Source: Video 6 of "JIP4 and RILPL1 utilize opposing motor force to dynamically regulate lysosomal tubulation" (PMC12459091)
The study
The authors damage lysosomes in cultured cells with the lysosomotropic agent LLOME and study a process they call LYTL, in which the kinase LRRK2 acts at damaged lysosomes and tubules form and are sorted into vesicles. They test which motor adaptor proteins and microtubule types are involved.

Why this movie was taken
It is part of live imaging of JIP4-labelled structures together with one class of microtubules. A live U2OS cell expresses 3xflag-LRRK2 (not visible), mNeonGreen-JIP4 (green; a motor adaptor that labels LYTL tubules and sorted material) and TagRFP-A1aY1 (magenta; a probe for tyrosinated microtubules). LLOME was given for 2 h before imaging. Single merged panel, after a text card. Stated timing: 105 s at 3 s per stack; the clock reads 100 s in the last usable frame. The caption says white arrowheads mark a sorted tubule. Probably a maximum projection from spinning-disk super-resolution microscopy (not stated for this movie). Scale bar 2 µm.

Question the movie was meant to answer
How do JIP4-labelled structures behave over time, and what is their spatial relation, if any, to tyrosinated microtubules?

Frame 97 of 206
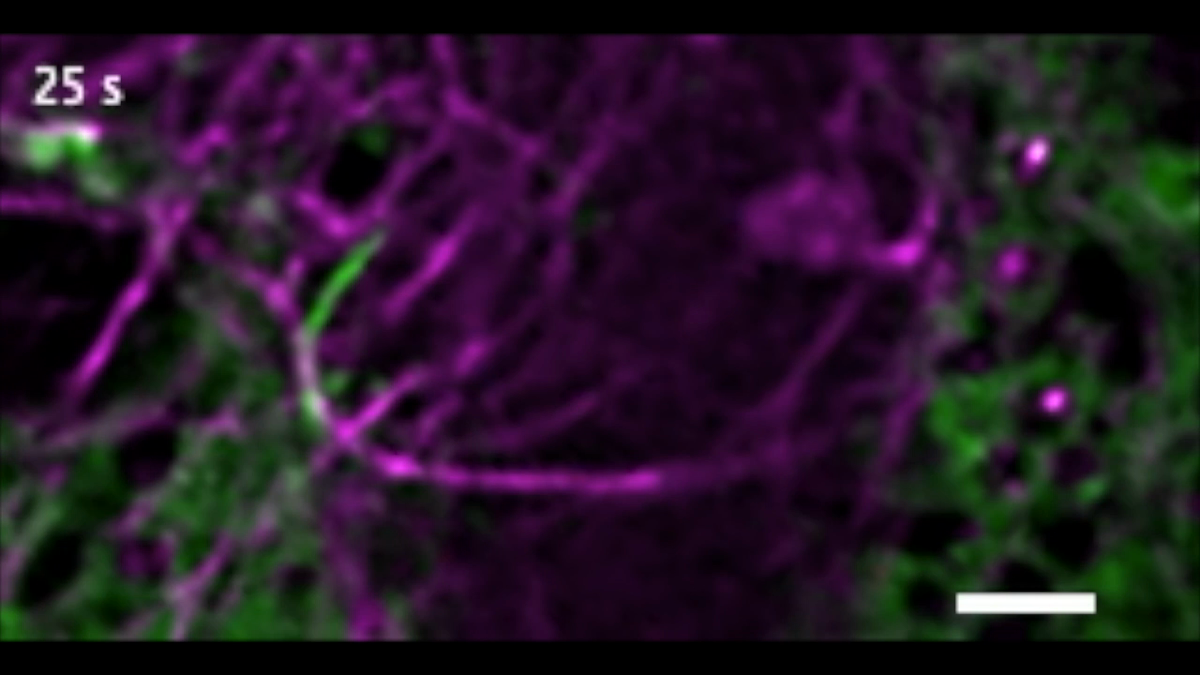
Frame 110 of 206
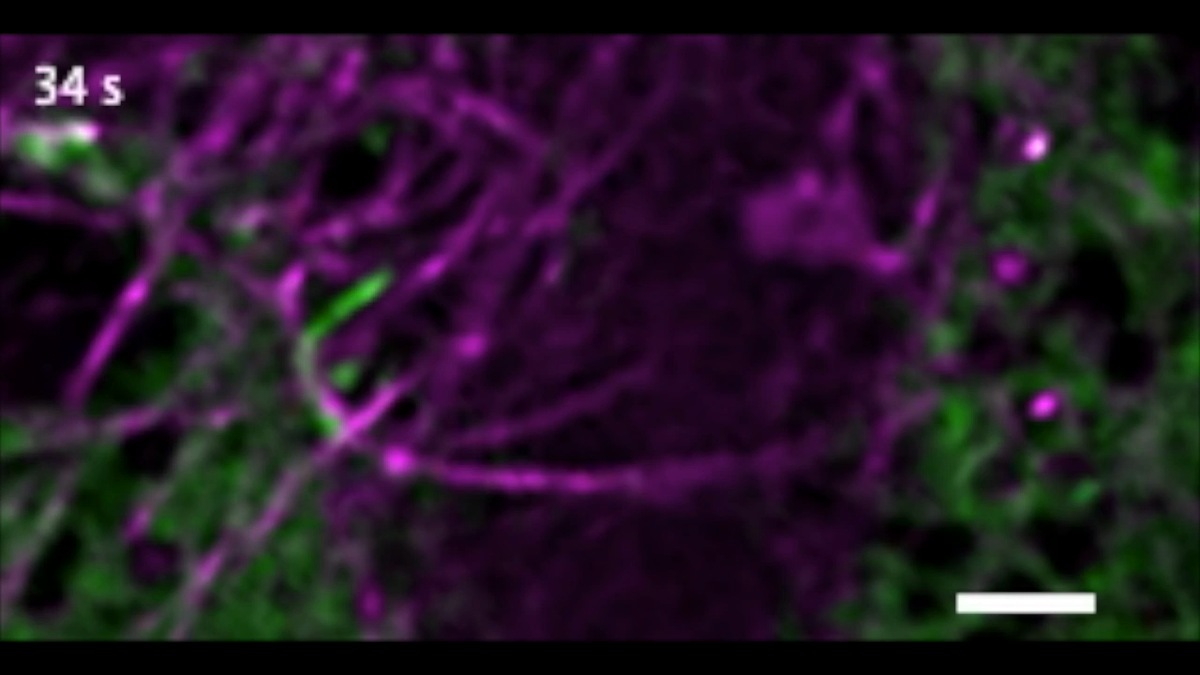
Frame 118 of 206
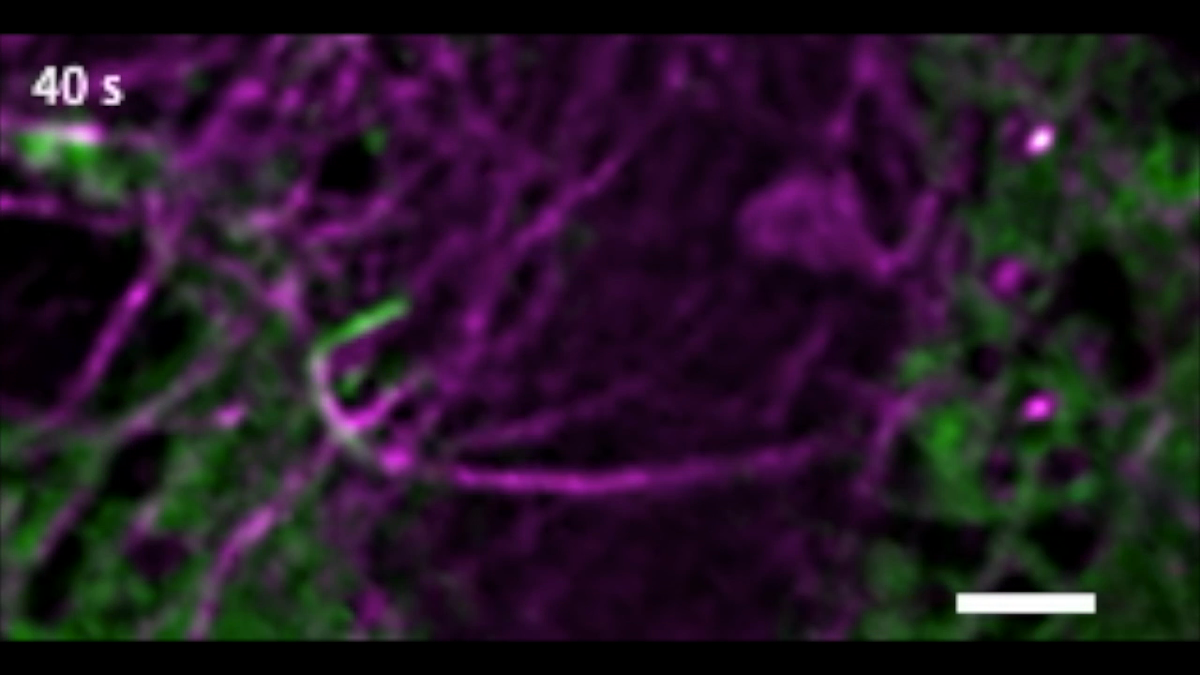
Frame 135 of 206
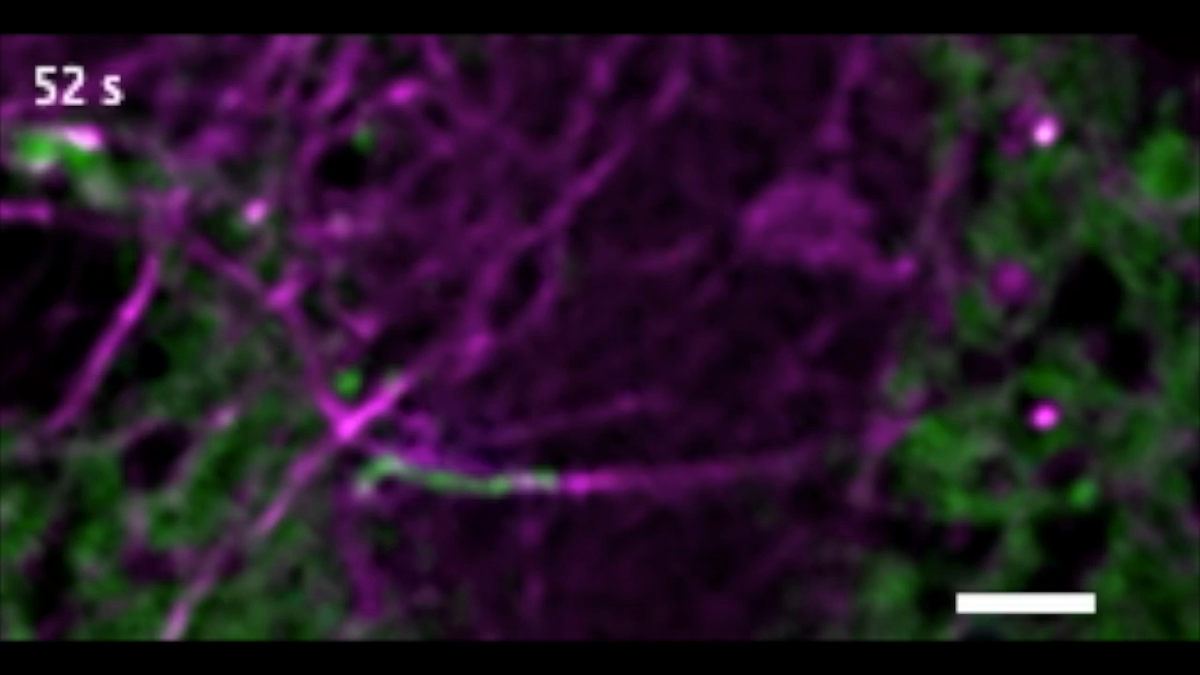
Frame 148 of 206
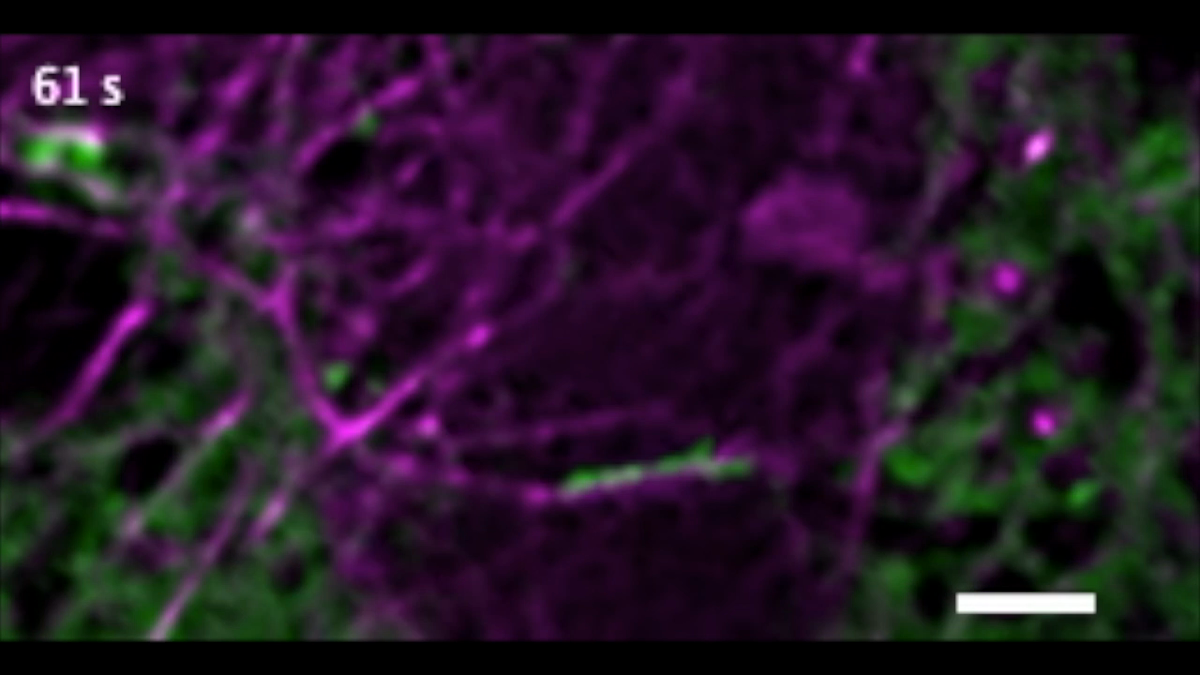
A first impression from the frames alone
The departing tubule may leave a small JIP4-positive remnant at its rear attachment site. At 22 s the hooked rear tip lies at this site. By 25 s the tip has swept away and a small pale spot carrying both labels sits within about 0.2 µm of the tip's last position. It stays near there while the carrier leaves. It looks more tubulin-rich at about 46-52 s, and a weak JIP4 spot remains nearby late in the movie. Around the same time, JIP4-positive length falls from roughly 3.5 to 3 µm. My inference is that the rear was held tightly enough that its end broke off on release, giving a small vesicle. That would be a scission mode separate from the mid-tubule division. A pre-existing vesicle uncovered by the tubule is the main alternative.

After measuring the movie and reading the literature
Tubule's supposed leftover spot was already there
In this one event, a small spot that seems to be left behind when a moving membrane tubule swings away was probably already beside the tubule 6 to 9 seconds earlier, so it need not be a broken-off tip.

The claim is that a JIP4 tubule, held at its rear, snapped on release at 22-25 s and left a small vesicle. It rests on one event. The test that would settle it, raw single-channel stacks with faster frames and a membrane label, cannot be run here.

The spot is seen. At 25 s it is compact, equal in both channels, and its green is not tubulin bleed-through, since nuclear microtubules have a green/red ratio of 0.19.

Its timing does not fit a fresh fragment. A shoulder already sits on the carrier's left flank at that place. Two-component fits give x=262 with amplitude 76-79 at 16 and 19 s, against x=261-262 and 82-84 for the free spot. Mirror subtraction places it within about 0.1 µm of the later spot in 3 of 3 stacks at 13-19 s. The fit also finds a separate vesicle at the front in 4 of 4 stacks. At 19 s the rear tip was about 0.7 µm away, so the shoulder was not the tip. The tip points to the site only at 22 s.

Several results count against a simple uncovered neighbour. The shoulder dims and merges at 22 s. Red signal there is diffuse before 25 s and not exactly co-located. Comparable spots fall within 0.2 µm of a random point only 1.3-4.7% of the time. A side bud or tethered piece therefore keeps some weight.

The supporting numbers decide nothing. Traced length is 3.72, 3.55, 3.27, 3.45, 3.32 µm and integrated JIP4 50.2, 48.8, 41.2, 45.0, 47.4 over 16-28 s. Later values are lower, but the dip precedes the free spot and the spot holds only 3.6-3.9 units, within the scatter. The later "remnant" is not one trackable object.

Of 4 other movies, 0 show a rear-tip remnant. In 1, Video 4, a carrier divides and leaves a larger piece that condenses to a dot. Video 5 shows fission with a small marked fragment. Video 2 warns against the inference: its dot at a fission site was there about 66 s before the break.

The paper shows this tubule from 37 s in Fig. 8 E and reports no remnant; the other figures opened show fission elsewhere or unrelated tests. Motor pulling is known to break coated tubes (PMC5576516).

My reading, inferred, is a structure already beside the carrier and uncovered as it left (0.72). Its identity and any breakage mechanism are untested.

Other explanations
1) The shoulder was a side bud or branch of the carrier that detached: about 0.15. For: contact, low random-coincidence rate, rear end pointing at it at 22 s, and Video 4 shows that carriers can divide and leave a piece. Against: no neck resolved, carrier signal loss not shown.
2) Rear tip snapped between 22 and 25 s, as claimed: about 0.08. For: tip position at 22 s, lower length and signal than at 16-19 s. Against: shoulder there earlier; signal 41.2, 45.0, 47.4 rises over 22-28 s; loss of 7% cannot be excluded.
3) Fluctuating cytoplasmic signal or sharpening: about 0.05. Against: seen by two methods and in 25-31 s.

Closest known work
PMC12459091 (source; opened): nearest; LYTL tubules fission into moving pieces, without a rear-tip remnant. PMC5576516 (opened passages): motor pulling breaks endophilin-scaffolded membrane tubes; same kind of mechanism, different coat and system. PMC11188082 (listing only): preprint of the source work. PMC7156633, PMC4021352 (listings only): motors in scission of endosomal tubules or carriers. What is left as new: nothing established.

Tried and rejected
Threshold segmentation of the carrier: merges neighbours and breaks the carrier at 22 s; replaced by path tracing. Mass balance: underpowered. Bleed-through: rejected. Drift: within a few pixels over 16-25 s. My first rough argument that such spots are common was replaced by a random-point test, which weakened it. Row fits at 1-10 s are unusable because the carrier crosses the site. Automatic tracking of the Video 4 split failed with a script error, so that split is described by eye.

